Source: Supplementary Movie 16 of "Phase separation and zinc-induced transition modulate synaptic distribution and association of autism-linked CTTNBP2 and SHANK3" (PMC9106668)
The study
The authors study how CTTNBP2, a neuron-specific protein of dendritic spines, is organised and how it moves inside cells. They test whether autism-linked mutations and added metal ions, including zinc, affect this.

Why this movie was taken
It is one of a set of fluorescence recovery after photobleaching (FRAP) recordings comparing normal and mutant CTTNBP2, with or without zinc. A living COS1 cell (monkey kidney line, no CTTNBP2 of its own) expresses CTTNBP2 carrying the M120I mutation and tagged with GFP; green shows where the tagged protein is. Zinc sulphate (1 mM) was added to the medium 30 min before bleaching. Single panel, one confocal focal plane, 37 °C. According to the methods, 15 scans are taken, a 5 ms 488 nm laser pulse bleaches a spot, and 385 more images follow at low laser power; the interval given for this mutant is 270 ms. No clock is printed. There is a red scale bar at lower right, but its label is too small to read with confidence.

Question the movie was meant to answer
How does the GFP signal in the bleached area behave over time after bleaching, in this mutant with zinc present?

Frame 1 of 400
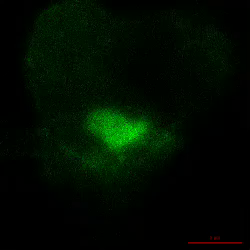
The COS1 cell has gathered much of its GFP-tagged M120I CTTNBP2 into one dense, irregular body, while a thinner pool of the protein lies around it. The cell makes no CTTNBP2 of its own, so the mutant is assembling without neuronal synaptic partners, although COS1 cytoskeletal proteins could still take part. In neurons, CTTNBP2 works in dendritic spines, where it binds cortactin and helps keep the actin-rich spine stable. Other work describes an N-terminal coiled-coil region, where M120I lies, through which copies of the protein associate, and a long disordered C-terminal part. Proteins built this way can form condensates ranging from fluid to gel-like, and zinc may tighten the contacts between them.

This frame falls before the bleach, with zinc already present for about 30 minutes. The body is lobed rather than round and shades gradually into its surroundings, which would fit a slow-relaxing assembly, merged clusters or protein held on a scaffold; shape alone cannot say which, or whether zinc caused it. The laser will destroy GFP in one spot without removing the protein. Signal can then return only if unbleached molecules move in and replace bleached ones, so its speed and extent will report how freely the mutant exchanges.

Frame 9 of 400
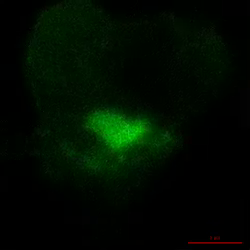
The mutant CTTNBP2 assembly holds steady over these roughly 2 seconds (at 270 ms per image), still before the bleach. The body keeps its lobes and notch, and neither it nor the thinner surrounding pool clearly gains or loses signal; the smoother grain looks like video compression rather than protein rearranging. The low-power scans are therefore not visibly bleaching the GFP so far, which gives a stable baseline for the later recovery.

A constant outline does not mean the molecules are still. CTTNBP2 could be entering and leaving the body at equal rates, or moving about inside it, without any visible change, because every copy carries the same label. The unrelaxed shape argues against a very fluid drop that rounds up within a second or two, but a viscous condensate, a gel or protein held on a scaffold would all look like this over so short a time.

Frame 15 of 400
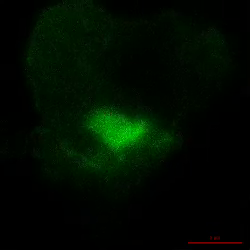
The mutant CTTNBP2 assembly remains at steady state through this last stretch of about 1.6 seconds, and by the stated protocol this should be the final scan before the pulse. The body keeps its lobes and notch, the surrounding pool stays thin, and neither shows sustained gain or loss. The tiny dark specks on one lobe are too small and isolated to read as a bleached spot.

The protein signal also stays uneven, stronger in the lobe beside the notch and toward the lower tip than in the broad lobe opposite. A single well-mixed fluid would tend toward uniform concentration, so this lasting difference could mean clusters of different packing, or binding to an uneven scaffold. It could equally reflect how much of the body's thickness lies in the focal plane. Recovery should therefore be judged against each spot's own signal before bleaching.

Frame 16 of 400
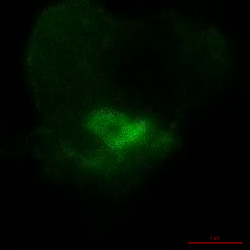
The pulse has destroyed GFP on part of the mutant CTTNBP2 assembly, so bleached and unbleached copies can now be told apart. Within one image the middle of the body, between the broad lobe and the lobe beside the notch, falls to about 44% of its earlier signal. The assembly keeps its outline, and a drop this abrupt in the expected frame fits photobleaching, not protein leaving.

The pit is not fully dark and its edges are graded. The broad lobe and the lower tip have each lost about a fifth of their signal, the lobe beside the notch about a seventh, and the thin surrounding pool only about 7%. Loss that shrinks with distance from the pit fits a halo of laser light around the spot, though some molecules may have swapped places before this image was taken; light from above and below the focal plane may also fill the pit. Still, the pit's survival shows that the mutant does not fully mix across the body within about 270 ms. This frame is the starting point for recovery.

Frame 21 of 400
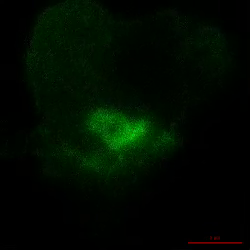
GFP signal is returning across the whole mutant CTTNBP2 assembly, not only in the bleached spot. Within about 1.4 seconds of the first post-bleach image the pit rises from about 44% to 48% of its pre-bleach signal, while the broad lobe climbs from 78% to 84% and the lobe beside the notch from 86% to 90%. The pit looks smaller mainly because the dimmed protein around it brightens; its contrast with those neighbours barely changes.

This weakens the idea that bleached copies in the pit are being replaced by neighbours from inside the body, since that should fill the pit faster than its surroundings and cost the bright lobe some signal. Unbleached copies could be entering everywhere from the thin pool or other focal planes. GFP leaving a temporary dark state is at least as likely: histone-GFP, which hardly moves, shows an apparent fast recovery of about 16% for this reason (PMC4169462).

The body keeps its lobes, so whatever exchange occurs does not involve the assembly flowing into a new shape.

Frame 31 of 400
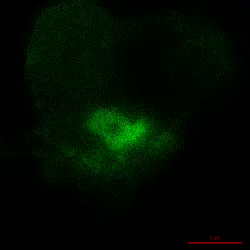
Mutant CTTNBP2 in the bleached spot keeps regaining a little signal, but still no faster than the protein around it. Over these roughly 2.7 seconds the pit creeps up to about 51% of its pre-bleach level, and the broad lobe to about 88% and the lobe beside the notch to about 94%. The pit therefore stays about a third dimmer than its surroundings once its earlier brightness is allowed for, and remains distinct about 4 seconds after the first post-bleach image. The sharper grain at the end is video compression, not a protein change.

If bleached copies were spreading freely through the body, the pit should broaden and fade into its neighbours. Its steady contrast suggests that many stay held there, by contacts between CTTNBP2 molecules or by a scaffold. The shared rise fits GFP leaving a dark state or entry from outside the plane better than mixing within the body.

In the paper's zinc-free M120I recording (Movie 15), the spot has regained over nine-tenths of its surroundings' level after the same number of images. The contrast suggests that zinc slows the mutant's exchange, although that is a single other cell.

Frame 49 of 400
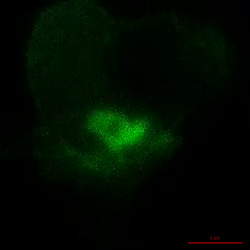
Mutant CTTNBP2 in the bleached spot makes a last small gain: over these 4.9 seconds the pit rises from about 51% to 54% of its pre-bleach signal, though its contrast flickers from image to image. By about 9 seconds after the first post-bleach image, a small dim patch still separates the broad lobe from the lobe beside the notch.

The dimmed protein around the pit also gains a few per cent, so the pit hardly closes relative to it. No dim zone spreads outward and the bright lobe shows no matching loss, which leaves the supply route open. A slow trickle of unbleached copies from the surrounding pool or other focal planes could do this, and so could the tail of GFP leaving a dark state.

The gain is slowing, as expected if a small exchangeable or photorecovering fraction is nearly used up beside a larger pool that stays bound. The lobes remain unequal, but they were unequal before the bleach, so this alone does not show blocked mixing.

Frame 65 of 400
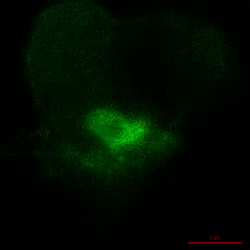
Mutant CTTNBP2 has settled at a plateau. Over these 4.3 seconds the bleached pit between the two lobes holds at about 55% of its pre-bleach signal, keeping the small gain of the previous seconds but adding nothing clear to it. Its depth varies from image to image without a steady trend about 13 seconds after the first post-bleach image.

The wider dim area now reaching into the lower part of the broad lobe appears abruptly alongside a smooth, compressed patch, so I would not read it as bleached copies spreading. Many bleached molecules probably remain near where they were hit, held by contacts with other CTTNBP2 copies or by a scaffold. A well-mixed fluid would be expected to erase so small a pit by now, unless it were very viscous. The unchanged outline and thin surrounding pool show that the assembly is neither dissolving nor visibly flowing, but slow exchange and true immobility still look alike.

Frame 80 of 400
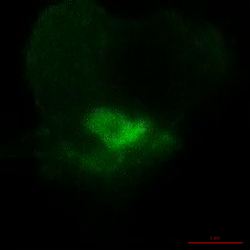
The mutant CTTNBP2 still has not evened out across the assembly. About 17 seconds after the first post-bleach image, the bleached pit remains a compact dim patch between the broad lobe and the lobe beside the notch, with no steady filling over these 4 seconds. The wider dimness in the lower broad lobe has gone while the pit stayed, which supports treating that dimness as compression rather than bleached copies spreading.

The pit's unchanged place and small size suggest that many CTTNBP2 copies rarely move far from their neighbours. Probably they are held by several contacts at once, so releasing one does not free the molecule; coiled-coil association or a cytoskeletal scaffold could do this. A gel-like or very viscous state fits better than a freely mixing fluid. A little exchange could still be hidden in the flicker, and whether zinc strengthens this hold needs the zinc-free comparison.

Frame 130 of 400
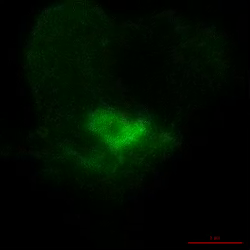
Mutant CTTNBP2 remains largely unmixed. The bleached pit between the broad lobe and the lobe beside the notch persists about 31 seconds after the first post-bleach image, with no steady filling or widening over these 13.5 seconds.

A lack of unbleached copies is unlikely to explain this: the lobe beside the notch stays bright right next to the pit and does not progressively dim, so gradual bleaching by the imaging scans is not obviously cancelling a recovery either. The limit is more likely how rarely molecules in the body let go of their partners and move. The pit also keeps its place relative to the lobes, so the material is not visibly flowing or churning.

Freely diffusing proteins generally cross so small a spot within seconds, so the longer wait strengthens the case for a gel-like or scaffold-held pool. Very slow exchange, below the flicker, remains possible.

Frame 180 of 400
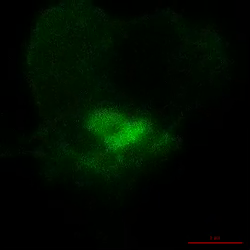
Mutant CTTNBP2 still holds its bleached copies near where they were hit. About 44 seconds after the first post-bleach image, the dim pit remains between the broad lobe and the lobe beside the notch, and it shows no steady filling over these 13.5 seconds. The longer wait makes a freely mixing fluid less likely still, though it cannot exclude exchange that takes minutes.

By the end, the dimness reaches from the pit toward the body's edge between the broad lobe and the lower tip, so the two look partly divided. Bleached copies creeping outward, the clusters loosening from each other, or a slight focus shift could each do this. However, a similar dimness came and went earlier with compression, so I would not call it spreading or splitting unless it lasts. The lobes otherwise keep their arrangement, and the thin surrounding pool shows no sustained change, so the assembly is not visibly dissolving.

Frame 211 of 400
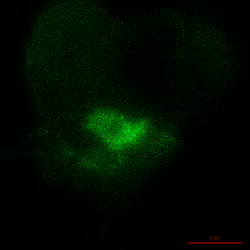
Mutant CTTNBP2 remains one continuous assembly, with the broad lobe still joined to the lower tip. The dimness between them disappears within about 1.4 seconds and does not return, so the partial division I raised last time was not the clusters separating or bleached copies creeping outward.

The bleached pit stays enclosed between the lobes for most of these 8.4 seconds, so many bleached copies are probably still held by neighbours or a scaffold. At about 53 seconds after the first post-bleach image it looks shallower and less sharply bounded, but this comes abruptly with coarser grain across the whole cell, so it is not yet evidence of recovery. Unbleached copies arriving by slow exchange should make the filling last and grow. The lobe beside the notch remains the brighter one and the surrounding pool stays thin, so the mutant is neither visibly evening out nor leaving the body.

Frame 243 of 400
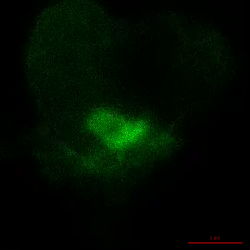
Mutant CTTNBP2 is still failing to even out across the assembly: about 61 seconds after the first post-bleach image, a dim patch remains between the broad lobe and the lobe beside the notch. The shallower pit in my last note was not lasting recovery, because it becomes distinct again within about 1.4 seconds and stays so for most of these 8.6 seconds. Unbleached copies arriving by exchange would not be expected to leave again together, so noise or compression explains that swing better. The pit softens once more at the end, again with coarser grain across the cell, so its true depth is uncertain and slow partial filling cannot be excluded.

After a minute, the pit has not steadily widened and the lobes keep their arrangement. Many bleached copies are therefore probably held by multiple contacts, in a gel-like network or on a scaffold, with exchange slower than this movie can resolve.

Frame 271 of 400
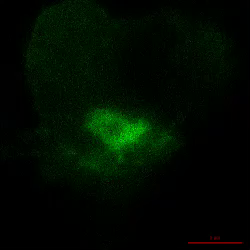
Mutant CTTNBP2 did not lastingly change its behaviour over these 7.6 seconds. Signal in the pit lifts briefly to about 60% of its pre-bleach level near the start, then returns to about 55% within about 3 seconds. Unbleached copies arriving by exchange should not leave again together, so this was a flicker, probably from compression. The pit still separates the broad lobe from the lobe beside the notch about 69 seconds after the first post-bleach image, without steady widening.

Many bleached copies therefore probably remain close to where they were hit. In other work M120I weakens contact between the protein's N- and C-terminal parts and its binding to cortactin, but the mutant still associates with normal CTTNBP2 (PMC7654188). Contacts able to hold an assembly together are thus expected to survive the mutation, and zinc may add to them. The lobes and thin surrounding pool also persist, so slow exchange with that pool remains possible, but no net loss from the body is visible.

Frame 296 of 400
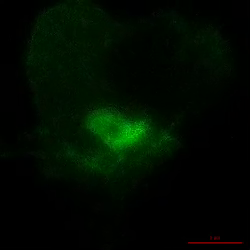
Mutant CTTNBP2 shows no visible change in exchange over these 6.8 seconds. About 76 seconds after the first post-bleach image, the bleached pit is still a compact dim patch between the broad lobe and the lobe beside the notch. It stays recognisable throughout the interval, neither filling steadily nor widening, so many bleached copies are probably still held close to where they were hit.

The pit is dim rather than empty. Its remaining signal could come from GFP that survived the pulse, light from above and below the focal plane, or unbleached copies that arrived early, so signal there now does not by itself measure recovery. A small mobile fraction could therefore coexist with a larger pool held in a gel-like network or on a scaffold. The lobes and thin surrounding pool also persist, so the assembly is not visibly dissolving while exchange within it stays limited.

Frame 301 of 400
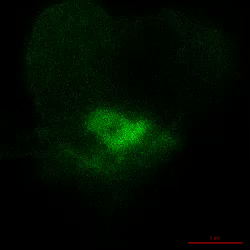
Mutant CTTNBP2 shows no visible change in exchange over these 1.4 seconds. The bleached pit between the broad lobe and the lobe beside the notch is still there about 77 seconds after the first post-bleach image. It looks more broken up at the end, but this comes in a single step with coarser grain across the whole cell, and its signal dips instead of rising, so it is not evidence of unbleached copies arriving.

That grain returns at multiples of 30 images, as it did about 4, 53 and 69 seconds after the first post-bleach image, which points to video encoding rather than protein rearranging. Comparing such images with each other is fairer: the pit stood at about 51% of its pre-bleach signal in the early one and stands at about 49% now, within the flicker. Many bleached copies therefore probably remain held by their neighbours or a scaffold, with no slow filling detectable over the intervening 73 seconds.

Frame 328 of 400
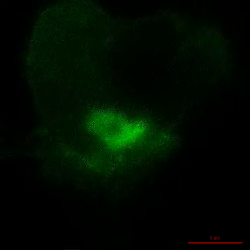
Mutant CTTNBP2 still has not evened out across the assembly. The bleached pit remains between the broad lobe and the lobe beside the notch about 84 seconds after the first post-bleach image, and it shows no steady filling over these 7.3 seconds. It is clear again soon after the coarse-grained image, so its broken-up look in my last note was not recovery.

By the end the pit looks wider and softer, merging with the dimmer side of the broad lobe. Bleached copies slowly leaking into their neighbours could do this, but this image is also smoothed by compression, and similar broadening reversed earlier, so I would not call it spreading unless it lasts. The lobe beside the notch stays brighter and the body keeps its shape. Many copies are therefore probably still held in a gel-like network or on a scaffold, with any exchange too slow to level the signal in this time.

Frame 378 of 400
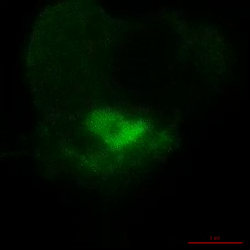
Mutant CTTNBP2 still holds many of its bleached copies in place about 98 seconds after the first post-bleach image. The pit between the broad lobe and the lobe beside the notch is again compact at the end of these 13.5 seconds, so the broadening in my last note did not last and was not bleached copies leaking into their neighbours. Its edge is harder to see in the coarse-grained image on the 30-image cycle and its contrast weakens briefly in smooth images soon after, then returns, so neither is recovery.

Bright protein has bordered the pit throughout without filling it. Contacts that rarely all release at once, within a gel-like network or on a scaffold, therefore probably limit exchange more than supply does. The pit stands at about 57% of its own pre-bleach signal, against 44% just after the pulse, so about a fifth of the lost signal has come back. The dimmed protein around it has regained as many percentage points of its signal, so even this fifth need not mean that a mobile minority moved in.

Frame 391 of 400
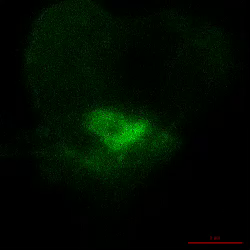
Mutant CTTNBP2 shows no visible change in exchange over these 3.5 seconds. About 101 seconds after the first post-bleach image, the bleached pit still separates the broad lobe from the lobe beside the notch. It stays in place in each image, including the coarse-grained one at the end, which falls on the 30-image encoding cycle and so makes the pit's edge and depth hard to judge.

Near the end of the recording, the assembly has therefore kept a visible record of the pulse for more than a minute and a half, while its lobes and thin surrounding pool persist. Many M120I copies probably stay bound within a gel-like network or to a scaffold, alongside a possible small mobile fraction that exchanged early. Visible persistence rules out complete recovery in this plane but not partial, slow recovery, and it cannot show whether zinc or the mutation sets the limit.

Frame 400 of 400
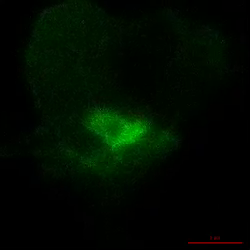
Mutant CTTNBP2 ends the recording still unmixed. About 104 seconds after the first post-bleach image, the bleached pit remains between the broad lobe and the lobe beside the notch, at about 56% of its pre-bleach signal. It becomes easy to see again within half a second of the last coarse-grained image and stays through these 2.4 seconds. Its softer look at the very end comes with compression smoothing, and similar broadening reversed before, so I would not call it bleached copies spreading.

With zinc present, then, this M120I assembly regained about a fifth of the lost signal, nearly all in the first 10 seconds, and almost nothing afterwards. Protein around the pit brightened over the same seconds, so the pit hardly filled relative to its neighbours. The simplest reading is that most copies are held by several contacts at once, in a gel-like network or on a scaffold; the early gain may be a mobile minority, GFP leaving a dark state, or both. In the paper's zinc-free M120I recording the spot became level with its surroundings, so zinc is a likely reason for the hold, but that compares only one cell with one cell.

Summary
CTTNBP2 copies associate through their N-terminal coiled coil, and M120I mutant protein still associates with normal CTTNBP2 (PMC7654188). Here the mutant forms a dense, lobed body in a COS1 cell that makes none of its own. The assembly kept its shape and signal for about 4 seconds before the bleach. The pulse (frame 16) cut signal in a spot between the broad lobe and the lobe beside the notch to about 44%, and dimmed the rest of the body by about a fifth, less with distance. Over the next 10 seconds the spot rose to about 55%, while the dimmed protein around it brightened too. After that the spot showed almost no further gain up to 104 seconds, and the pit did not widen. Its swings reversed, some in step with video encoding. The body neither dissolved nor visibly flowed. Most copies are probably held by several contacts at once, in a gel-like network or on a scaffold. The early gain could be a mobile minority, GFP leaving a dark state, or both.

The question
The bleached area recovers early, slightly and incompletely. Its signal goes from about 44% of the pre-bleach level (frame 16) to 48% (frame 21), 51% (frame 31) and 55% (frames 49 to 100), then stays near 56% to frame 400. About a fifth of the lost signal returns, with a time constant near 5 seconds. Relative to the protein around it, the spot goes only from 63% to 66%, so there is little sign of filling by neighbours. The same measurement detects recovery elsewhere: in the paper's zinc-free M120I recording (Movie 15) the spot becomes level with its surroundings, and in a normal-protein recording (Movie 14) it reaches over 90% of them. The movie therefore answers the question clearly for this cell. With one cell per condition, the comparison suggests but does not prove that zinc slows the mutant's exchange.

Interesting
First, the body outside the spot lost about 22% of its signal at the pulse and regained half of that within about 10 seconds. The zinc-free M120I and normal-protein movies show nearly the same course, although their spots recover very differently. This part may thus be GFP leaving a dark state, which gives even nearly immobile histone-GFP about 16% apparent fast recovery (PMC4169462). The measurement is firm, the cause uncertain. Bleaching a fixed cell in the same way, or using a dye tag that does not photoswitch, would test it.

Second, the body stays lobed and does not round up in about 108 seconds. The M120I body without zinc is a compact oval, and normal protein with zinc (Movie 9) also forms irregular clumps whose bleached spot barely refills. Zinc may therefore turn fluid bodies into gel-like ones that cannot relax, or a cytoskeletal scaffold could hold them. Confidence is low to moderate, with one cell each. Following one cell before and after zinc, then removing zinc with a chelator, and disrupting actin and microtubules, would separate these possibilities.

Third, the body lies beside a large region of the cell almost free of mutant protein, possibly the nucleus. It might therefore be a juxtanuclear deposit of overexpressed protein rather than a functional condensate. Confidence is low, since no organelle is labelled. Nuclear, centrosome and vimentin markers, and lower expression, would test this.

